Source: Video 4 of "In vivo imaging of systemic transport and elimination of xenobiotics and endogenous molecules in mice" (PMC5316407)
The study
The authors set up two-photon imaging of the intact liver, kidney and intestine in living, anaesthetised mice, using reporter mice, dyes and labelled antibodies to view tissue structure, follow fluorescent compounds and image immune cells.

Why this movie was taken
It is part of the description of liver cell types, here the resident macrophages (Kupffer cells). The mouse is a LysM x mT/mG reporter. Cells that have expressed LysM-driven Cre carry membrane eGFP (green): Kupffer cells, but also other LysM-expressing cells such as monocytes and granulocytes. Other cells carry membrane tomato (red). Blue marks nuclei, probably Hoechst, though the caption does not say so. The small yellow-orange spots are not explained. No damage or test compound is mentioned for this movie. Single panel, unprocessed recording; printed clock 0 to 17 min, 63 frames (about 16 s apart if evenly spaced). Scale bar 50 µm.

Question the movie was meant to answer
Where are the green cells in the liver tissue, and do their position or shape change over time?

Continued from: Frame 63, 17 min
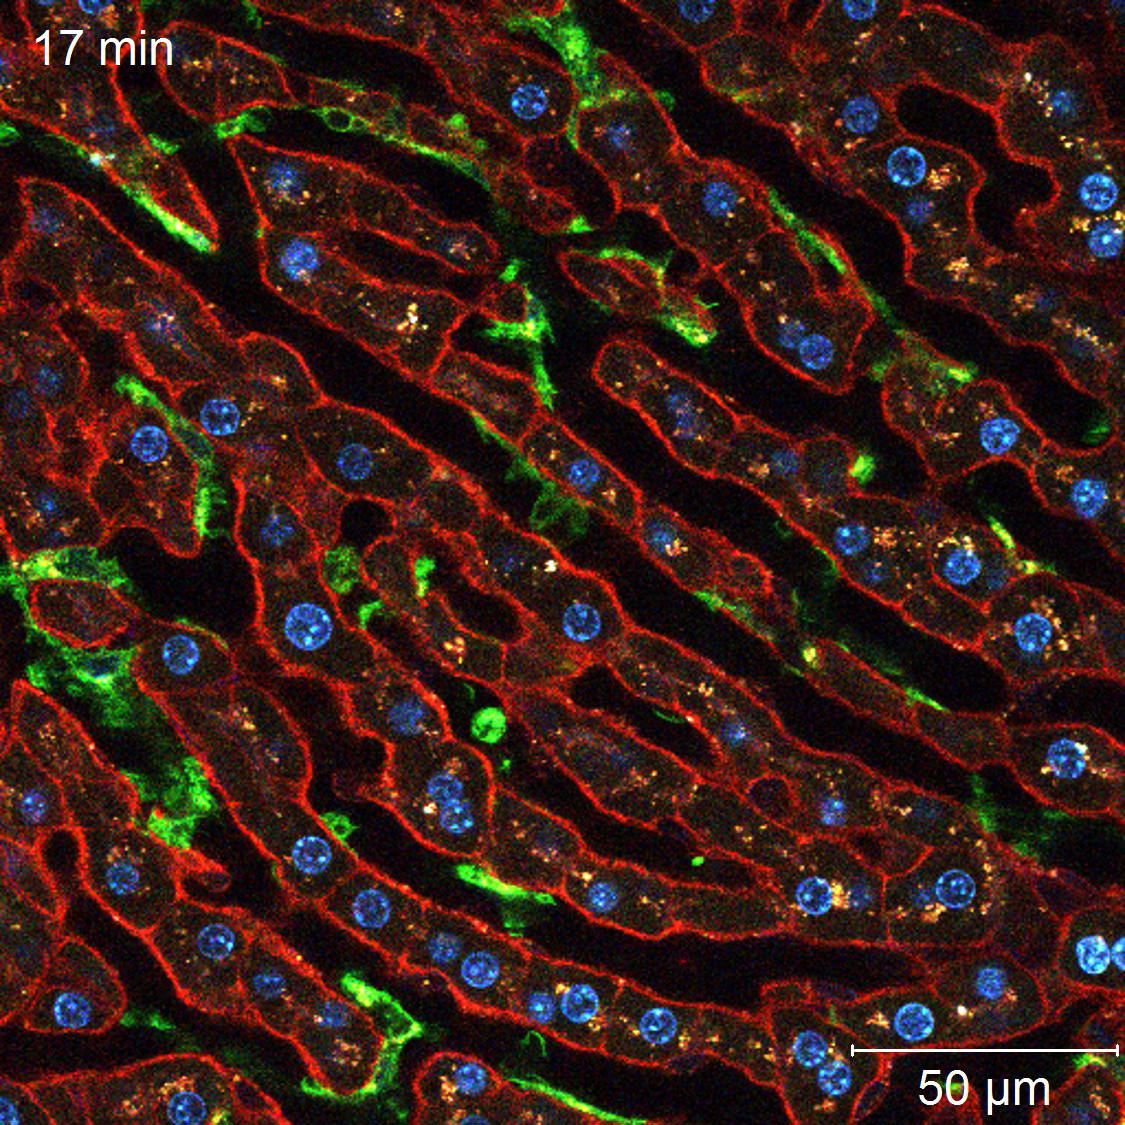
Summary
Kupffer cells work as anchored filters in the liver's blood channels. Membrane tomato outlines hepatocyte plates and eGFP marks the LysM lineage between them; most eGFP-positive cells line or bridge sinusoids and keep their addresses from 0 to 17 min. Their membrane does not rest. The large mass is ruffled at 0 min, strand-crossed and then dense at 3 to 4 min, open in the middle with a dense lower end at 11 min, and only partly refilled at 17 min. Ruffles and processes turn over within about a minute, probably through actin, renewing the surface that meets blood. Static bodies with highly motile protrusions were also reported for Kupffer cells in healthy mice by later intravital work that included this reporter (PMC9525399).

Leukocyte-like round cells come and go. One stays beside a plate for over three minutes, one holds a single spot for about 1.5 min, one crawls at roughly 12 µm/min near 15 min, and one stays nearly arrested from about 15 min to the end.

The tissue plane limits part of this. It shifts in steps, mainly near 10 min, between 12 and 14 min, when recording paused, and near 15 to 16 min, and returns only partly by 17 min. The shrinkage of the large mass after 12 min, much of its reappearance, and the apparent loss of a side branch cannot be read as withdrawal and rebuilding.

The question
The eGFP-positive cells lie in sinusoids, mostly flattened on their walls or spanning the lumen, with a few round cells inside; the frames at 0, 4, 10 and 17 min show this clearly. Spread cells, probably Kupffer cells, change shape without migrating: compare the large mass at 0, 3, 4 and 8 min, when neighbouring nuclei are nearly unchanged. Even a small lumenal process that briefly forms a cup near 8 min keeps its spot, within about 2 µm, throughout. Some round cells change position or disappear, and the 17 min frame shows one arrested.

The answer is clear for location and anchoring but partial for the rest. One plane cannot fully separate protrusion from focus change, especially from 12 min on; LysM-Cre cannot identify individual cells, and scans about 15 s apart cannot track fast ones.

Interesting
1. The large Kupffer cell mass repeatedly opens and refills its sinusoid: its membrane covers from about a quarter to half of the middle lumen, with several swings, roughly two minutes apart, before 10 min. This could alternately expose capture surface and let blood pass. I am confident of the remodelling then, since most swings occur with steady nuclei, but not of a true rhythm, its function or whether this is one cell. Fast z-stacks with labelled plasma and flowing beads would test whether flow and capture follow the cycles.

2. Leukocyte-sized cells reuse one small central sinusoid. One arrests there from 4 to 6 min; near 14 min another sits at nearly the same spot, then creeps about 10 µm to a looped Kupffer cell process; at 17 min a third body lies near that process. The vessel could be narrow or its Kupffer cell adhesive. Confidence is low, given so few events and the focus shift. Ly6G and F4/80 antibodies, longer recording, and adhesion blockade or Kupffer cell depletion would help.

3. A tomato-positive spot keeps its place within or against the mass's lower end. When the plane shifts, near 14 to 15 min, it merges with a knob of the sinusoid wall, so adjoining endothelium is more likely than captured membrane; confidence is moderate. Z-stacks with endothelial and lysosomal labels would distinguish them.

